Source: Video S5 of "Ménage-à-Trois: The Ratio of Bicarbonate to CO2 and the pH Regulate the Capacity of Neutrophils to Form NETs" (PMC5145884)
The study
The authors keep neutrophils freshly isolated from the blood of healthy human donors in media with different bicarbonate, CO2 and pH, and test whether these conditions affect the formation of neutrophil extracellular traps (NETs), which are released, decondensed chromatin carrying cell proteins.

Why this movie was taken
It compares cells with and without DIDS, an anion channel inhibitor. Both panels show live neutrophils in isotonic HBSS with 75 mM bicarbonate and 1% BSA at ambient CO2; top, no DIDS; bottom, 0.1 mM DIDS. The movie opens with a text card naming the conditions. Green is Hoechst 33342 (DNA dye that enters intact cells); red is propidium iodide (DNA dye normally kept out by an intact plasma membrane, so it marks DNA it can reach). Colours lie over a grey transmitted-light image. One image every 30 s for 30 min; the printed number is time in seconds; scale bar 20 µm.

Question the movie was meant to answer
Do the nuclei, DNA staining and shape of neutrophils in high bicarbonate change over 30 min, and does DIDS make any difference to what happens or when?

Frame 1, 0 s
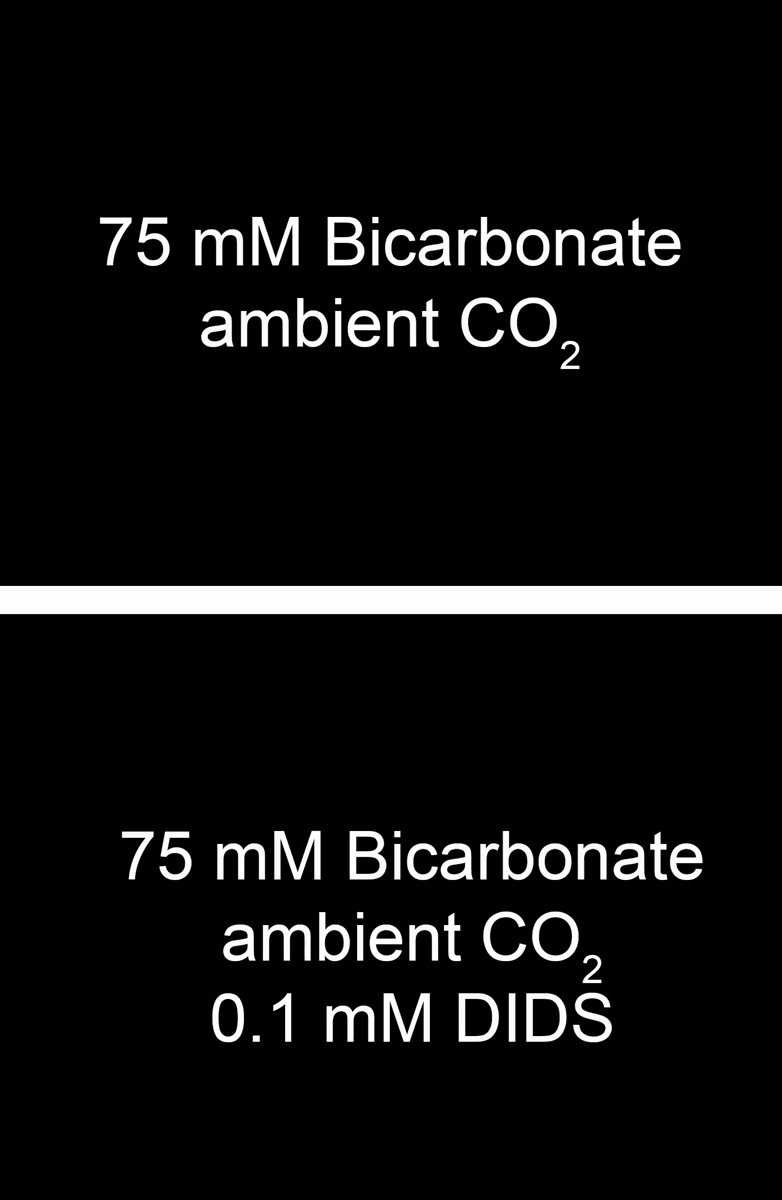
Human neutrophils are the system here: short-lived blood cells with a nucleus pinched into several lobes of compact chromatin, and a cytoplasm packed with granules of elastase, myeloperoxidase and antimicrobial proteins. They normally crawl, engulf microbes and degranulate. From other work, they can also make NETs: histones are modified or clipped, chromatin swells, lobes merge, the nuclear envelope fails, and DNA escapes once the plasma membrane ruptures.

The medium holds roughly three times the bicarbonate of plasma (about 24 mM) with little CO2 to balance it, so it should be alkaline. In other work, raising outside pH raises the cytosolic pH of resting neutrophils within 10 to 20 min [PMC5816902], and bicarbonate itself boosts PAD4 and histone citrullination independently of pH [PMC5778117]. Bicarbonate entering through anion exchangers or cotransporters might therefore act in either way. DIDS blocks many of these transporters, but also chloride channels, so any effect would implicate anion transport without naming one protein. Hoechst will report nuclear shape and chromatin spread in intact cells, while propidium iodide will report when DNA becomes accessible, through membrane failure or release; its entry alone would not distinguish NETs from other lytic death.

No cell is visible yet: the frame only names the two conditions, with and without 0.1 mM DIDS. The neutrophils' starting nuclear shape, viability and spreading therefore remain unknown.

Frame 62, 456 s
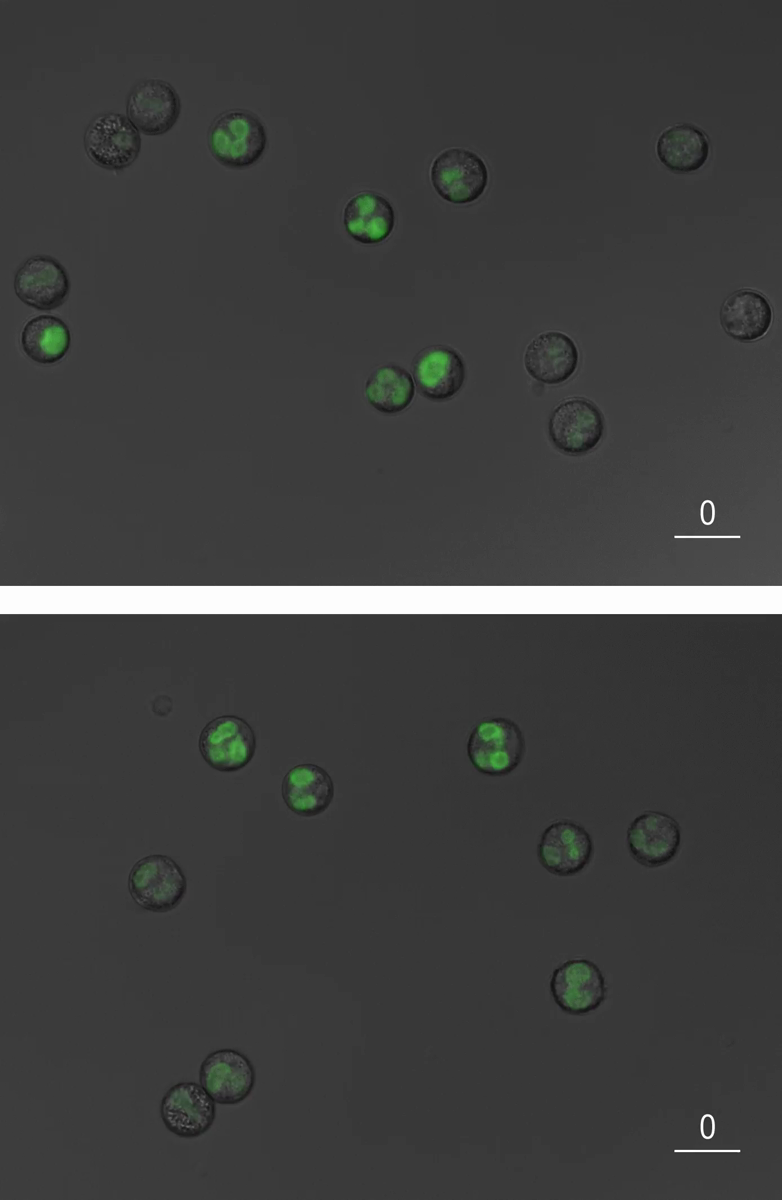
The neutrophils begin intact and at rest in both conditions; the printed clock reads 0 s, so this is the baseline. Hoechst marks separate lobes in many cells with and without DIDS, the compact chromatin of a mature neutrophil, and no propidium iodide signal is seen, so the plasma membranes still keep that dye out. Two cells without DIDS hold one broad, bright mass, which could be overlapping lobes seen end-on or nuclei already rounding up.

Hoechst brightness differs widely between neighbours, and several cells without DIDS barely stain. Uneven dye entry, dye export or focal depth probably explains this better than differences in DNA content, so later brightening alone will not prove chromatin change; lobe merging and spread will be the safer signs.

The cells are round and granular, without lamellipodia or a crawling shape. At roughly 16 µm they are wide for round blood neutrophils, perhaps flattened on the glass or slightly swollen. Any DIDS effect has yet to appear.

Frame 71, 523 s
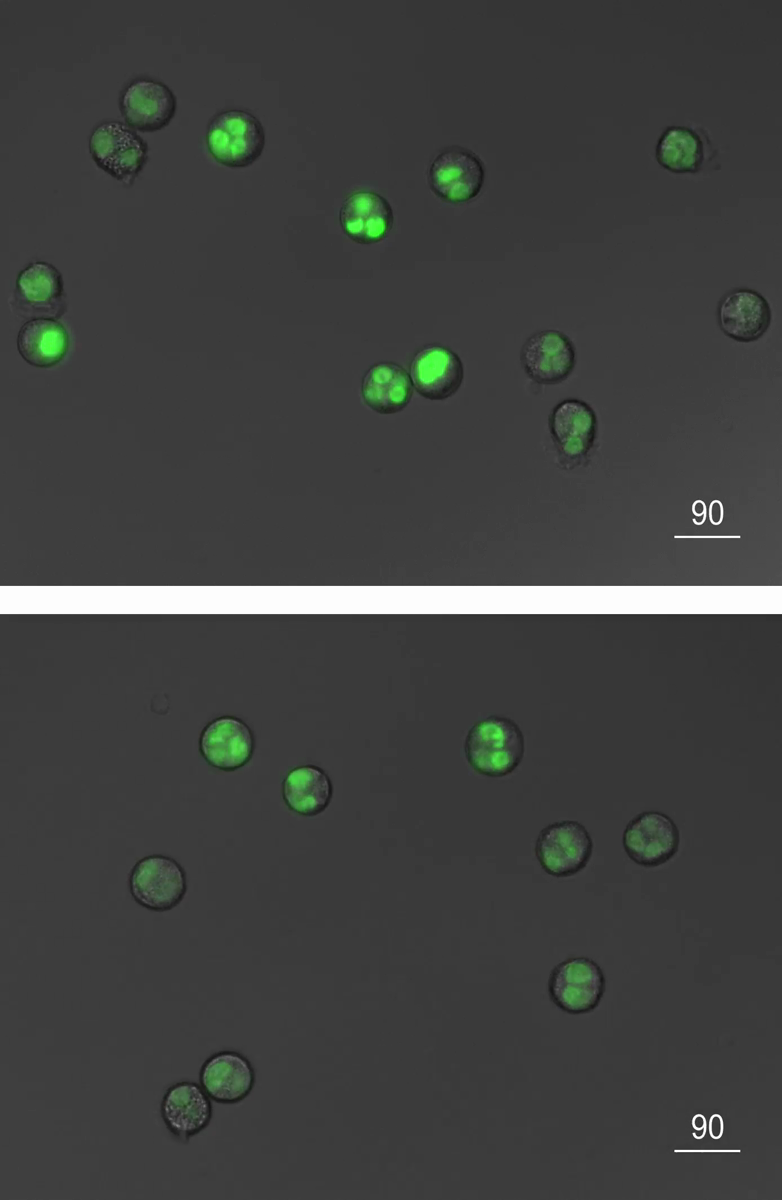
Some neutrophils leave the resting state within 90 s and begin to change shape, mostly without DIDS. One granular cell there has pushed out a ragged protrusion by 30 s, another elongates by 60 s, and two more show thin, granule-poor skirts, so about four of thirteen respond. With DIDS, only one of nine has a small projection, at 90 s. Actin assembly at the cell edge probably drives this, triggered by contact with the glass, the alkaline medium or both. In other work, chloride efflux supports neutrophil spreading, so DIDS could be blunting it, but the sample is small.

Hoechst brightens in both conditions, more strongly without DIDS, and nuclei that barely stained now show up. Lobes remain distinct in most cells where they were clear, so continuing dye uptake explains this better than decondensation. The two broad nuclei are now too bright to judge their texture. No propidium iodide signal appears, so these moving cells still exclude that dye.

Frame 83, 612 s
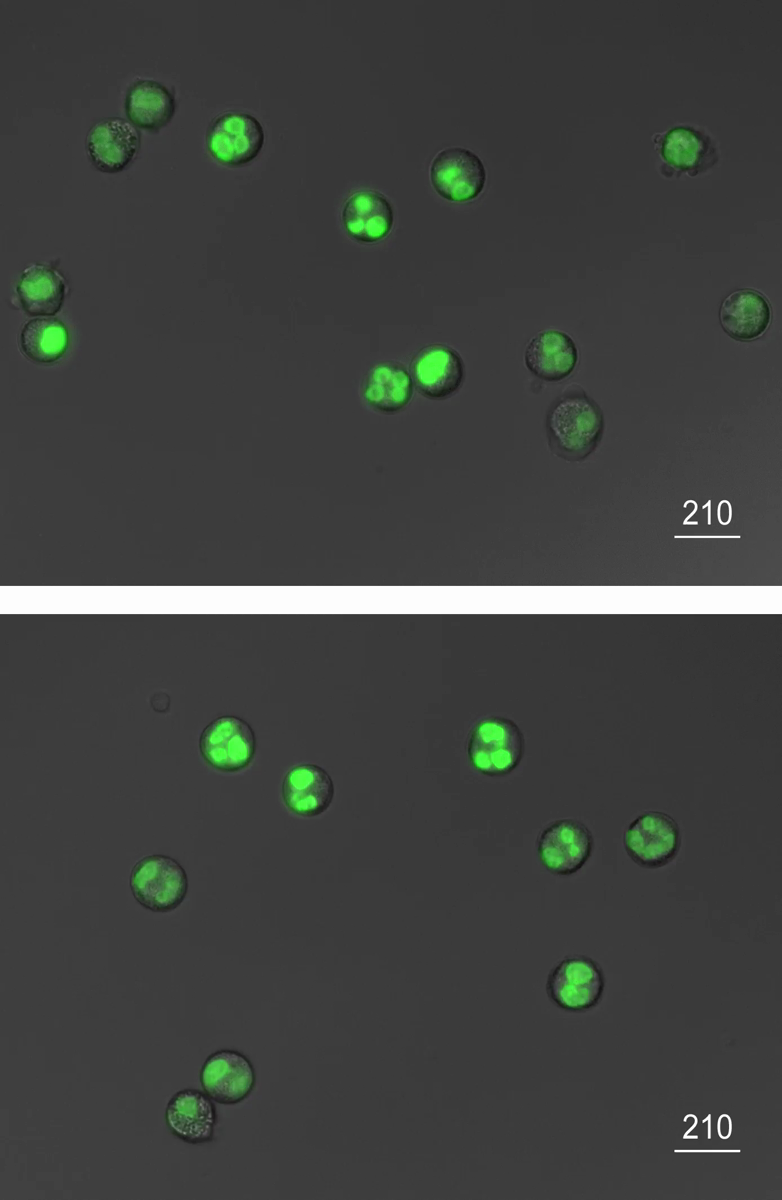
Without DIDS, the responding neutrophils keep remodelling their edges, and one now flattens abruptly. That cell stayed elongated with two distinct lobes until 180 s. By 210 s it is broad, with a thin, granule-poor margin, and its Hoechst signal is one dim, blurred patch. Lobe merging could produce this, but so could nuclear rotation or a shift out of focus as the cell spreads, so I would not yet call it decondensation. Two other cells elsewhere in the field carry ragged ruffles or blebs on several sides without travelling far, while the first cell to protrude has largely rounded up again. This looks like unpolarised cortical activity, probably actin-driven, rather than directed crawling.

With DIDS, the cells stay round, apart from the one with a small projection. Their Hoechst signal climbs steadily and sharpens separate lobes, closing the earlier brightness gap, so dye loading was probably just slower there. Propidium iodide remains absent in both conditions, giving no sign of membrane failure or NET release.

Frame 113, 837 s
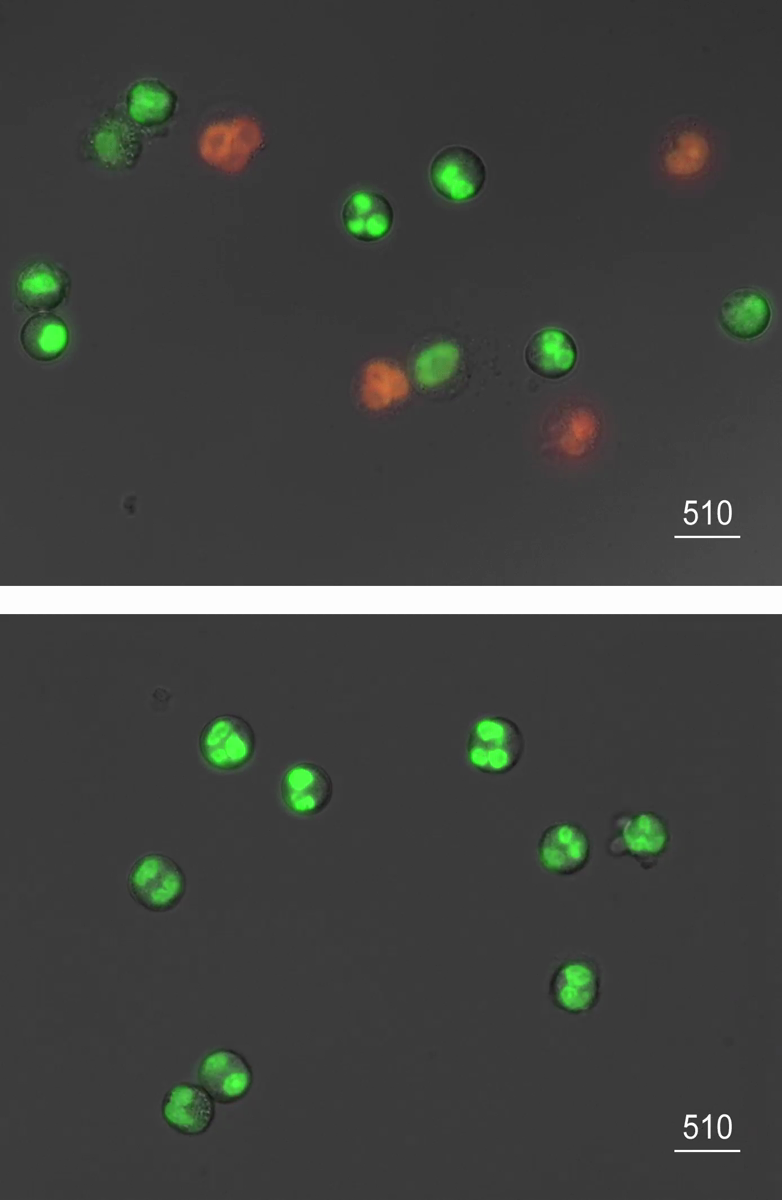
Without DIDS, neutrophils now lose their membrane barrier one after another: four of thirteen take up propidium iodide by 510 s, against none of nine with DIDS. The cell that flattened at 210 s goes first, at 240 s, so that flattening was probably early membrane failure rather than spreading. Each cell loses its sharp, refractile edge as its Hoechst signal dims, while propidium iodide builds over a minute or more, probably displacing or quenching Hoechst.

Two of these cells were round with clear lobes shortly before failing, so blebbing is not a required prelude. Their lobes swell and blur around the time of permeabilisation, one nucleus going from about 12 to 16 µm across within two minutes, suggesting chromatin loosens as ions and water enter. The DNA stays near the nucleus, so this is lytic death with nuclear swelling, not yet clear NET release. By 510 s two more cells have lost their edges, one broad-nucleus cell and the granular cell that protruded first, still without obvious propidium iodide.

With DIDS, lobes stay compact, though one cell turns irregular by about 390 s and blebs strongly from 450 s. Blocked anion entry could explain this protection.

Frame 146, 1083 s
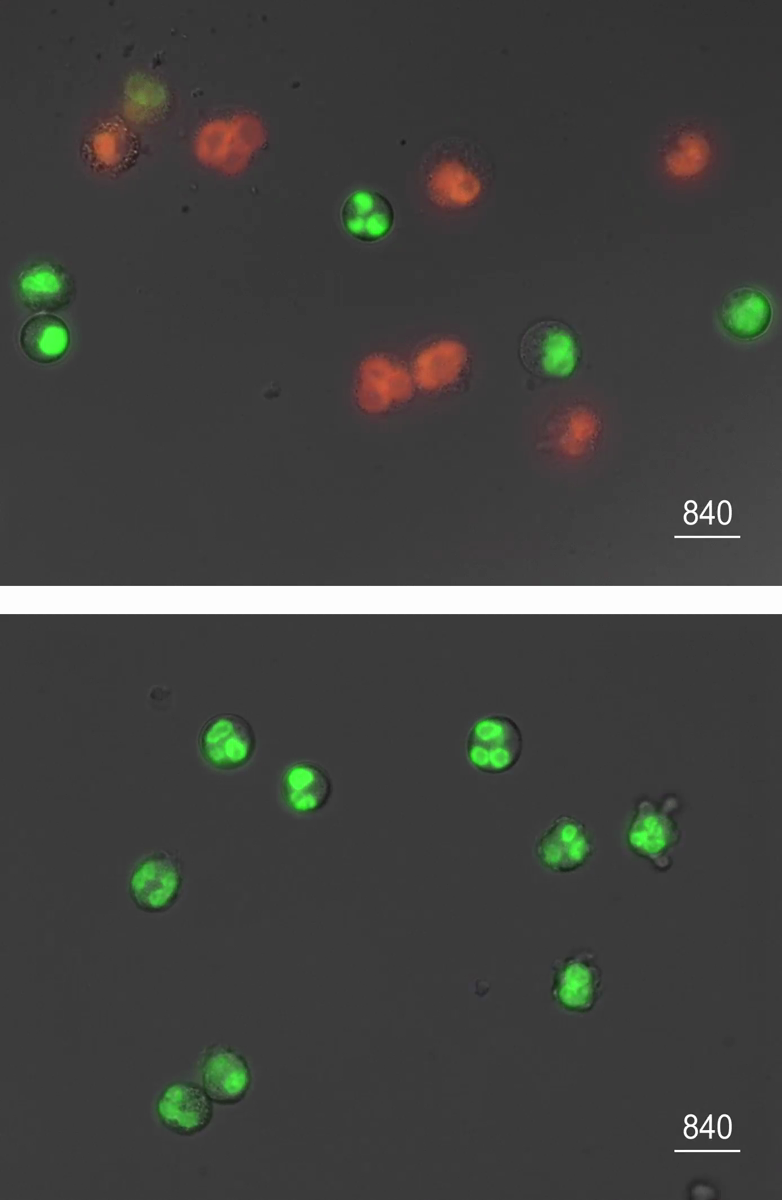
Without DIDS, membrane failure keeps spreading: eight of thirteen neutrophils are propidium iodide-positive by 840 s, and a ninth is failing. The collapse is abrupt. Within 60 s a round cell loses its refractile edge, balloons into a pale ghost, and its lobes blur into one broader nucleus. Propidium iodide appears only afterwards, then builds over one to three minutes. Nuclear swelling therefore starts no later than detectable dye entry; small ions and water probably cross first, loosening chromatin by salt and pH shifts. Hoechst also begins dimming before propidium iodide is visible, so displacement covers only the later part; dilution of chromatin or dye loss probably contributes. The DNA still stays within the ghosts, without strands, but the widest nucleus, at about 18 µm, now matches an intact cell.

With DIDS, all nine cells exclude propidium iodide and most keep distinct lobes. Yet cortical activity spreads there too: the first blebbing cell retracts its blebs and pushes out new ones, a second is studded with small blebs by 600 s, a third starts at about 750 s, and two more grow thin ruffles from about 700 s. DIDS therefore does not block blebbing and may act mainly on the lytic step, or delay it.

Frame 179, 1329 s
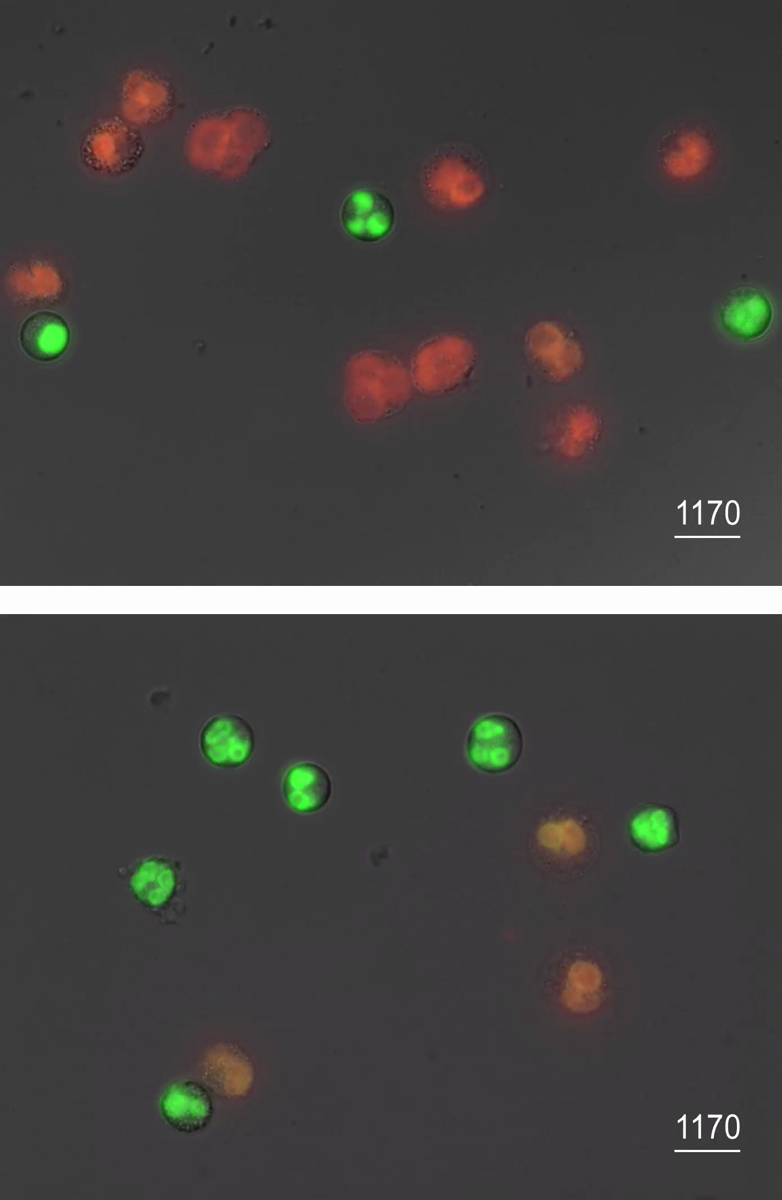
With DIDS, neutrophils now lyse too, so DIDS delays membrane failure here rather than preventing it. Three of nine cells take up propidium iodide, the first detectably at 990 s and all three by 1050 s, against 240 s for the first without DIDS. The order is familiar: the refractile edge fades, Hoechst dims, lobes smooth and blur, then propidium iodide builds over two minutes or so. Two of these cells had blebbed, one violently within a minute of collapse, and the third carried thin ruffles; yet the earliest bleb-former pulled in most of its blebs and still excludes the dye, and another intact cell only now blebs strongly. Blebbing therefore signals strain on the cortex, not immediate commitment to die. Slow bicarbonate entry past a partial block could explain the delay; binding of DIDS to albumin might also weaken it.

Without DIDS, ten of thirteen are permeable. In several early ghosts the nucleus keeps widening and fading after lysis, two now reaching about 19 to 20 µm, wider than an intact cell, so chromatin continues to loosen, but its DNA stays cell-bound. With DIDS, the newly permeable nuclei are about 12 to 13 µm across, within the range of untreated nuclei just as soon after lysis.

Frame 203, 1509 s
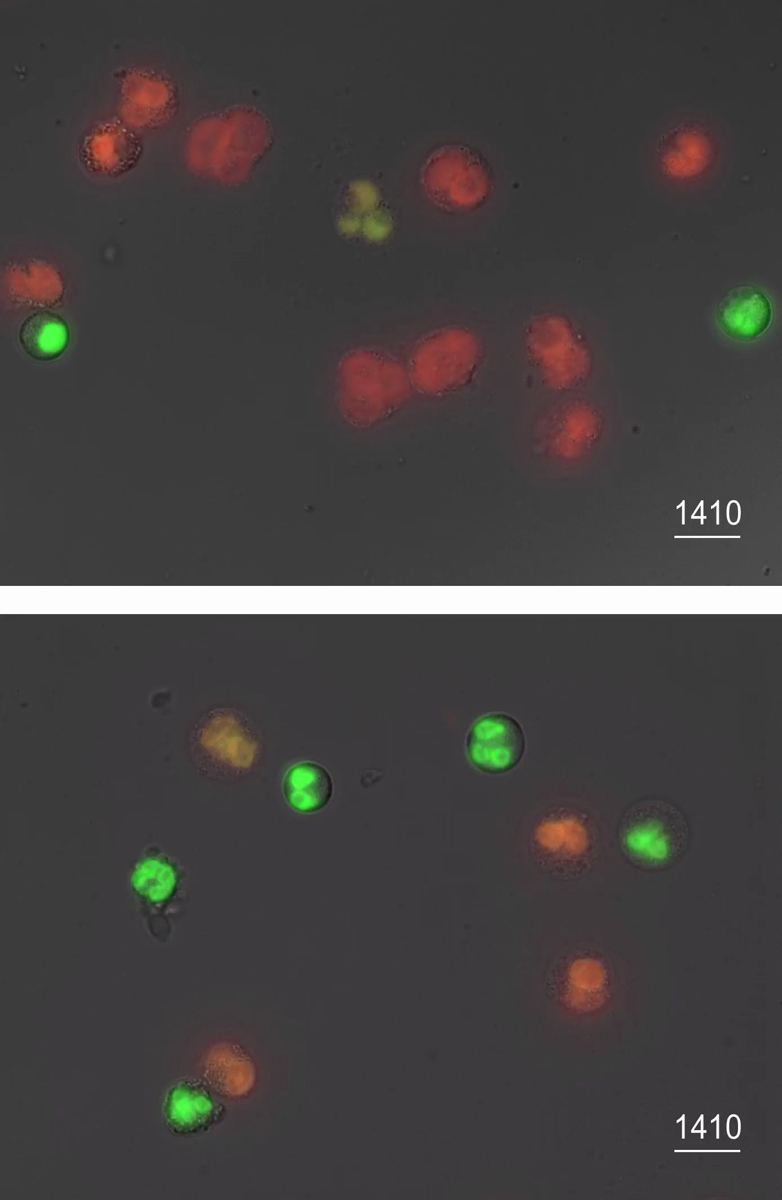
Lysis continues in both conditions and DIDS-treated neutrophils are catching up: four of nine now take up propidium iodide and a fifth has just failed, against eleven of thirteen without DIDS. The fourth DIDS cell was smooth and round until 1230 s and a pale ghost by 1260 s, so there too a cell can lyse without blebbing first. The fifth, the earliest bleb-former, bulged until 1350 s; by 1410 s it is a ghost swollen from about 15 to 21 µm, its lobes blurred and propidium iodide barely detectable. Water influx through an already leaky membrane probably drives this.

Without DIDS, the cell lysing at 1290 s keeps three separate lobes two minutes later although its nucleus has widened, so lysis does not always merge them at once. In three earlier ghosts the chromatin, now about 19 to 22 µm across and wider than an intact cell, has spread out to the granule-studded rim.

With DIDS, the first permeable nuclei remain about 13 to 14 µm across after six minutes or more. Untreated cells that changed shape before dying have equally small nuclei at that stage, whereas untreated cells that stayed round swell further, so the cell's history may matter more than DIDS. No DNA strands leave any cell.

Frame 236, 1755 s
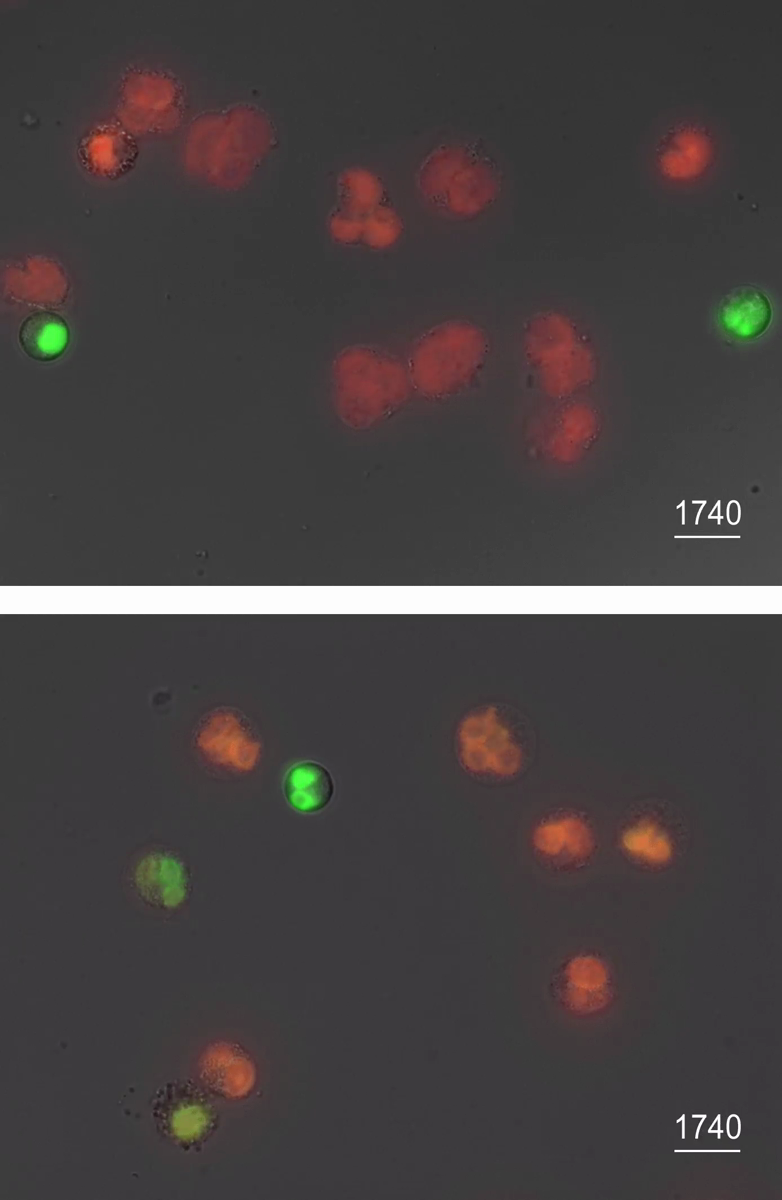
With DIDS, neutrophils have now lysed almost as completely as without it: eight of nine are permeable by 1740 s, against an unchanged eleven of thirteen. DIDS therefore mainly buys time, probably by slowing an anion-dependent load that eventually overwhelms the cell.

Three DIDS-treated cells fail in this interval. A smooth, round one becomes a pale ghost between 1410 and 1470 s, with propidium iodide building from about 1500 s while its lobes stay distinct and its nucleus spreads to 18 µm, as wide as many untreated ones at the same stage. Another withdraws a long bleb and rounds up by 1620 s, then loses its barrier by 1680 s, so retraction is not recovery. In the third, the lobes blur into one mass. DIDS thus does not prevent chromatin swelling; the small nuclei with DIDS belong to cells that blebbed or ruffled before lysis.

Untreated ghosts keep broad nuclei whose propidium iodide spreads thinner without falling in total, so they fade by loosening rather than bleaching. In one, chromatin had filled the ghost; between 1500 and 1530 s the smooth rim gives way and granules spill out on one side while the chromatin spreads further, the closest approach here to release, though no strands escape. The untreated cell that lysed at 1290 s still has three swollen lobes, so merging varies. One untreated survivor's broad nucleus shows that shape did not predict lysis.

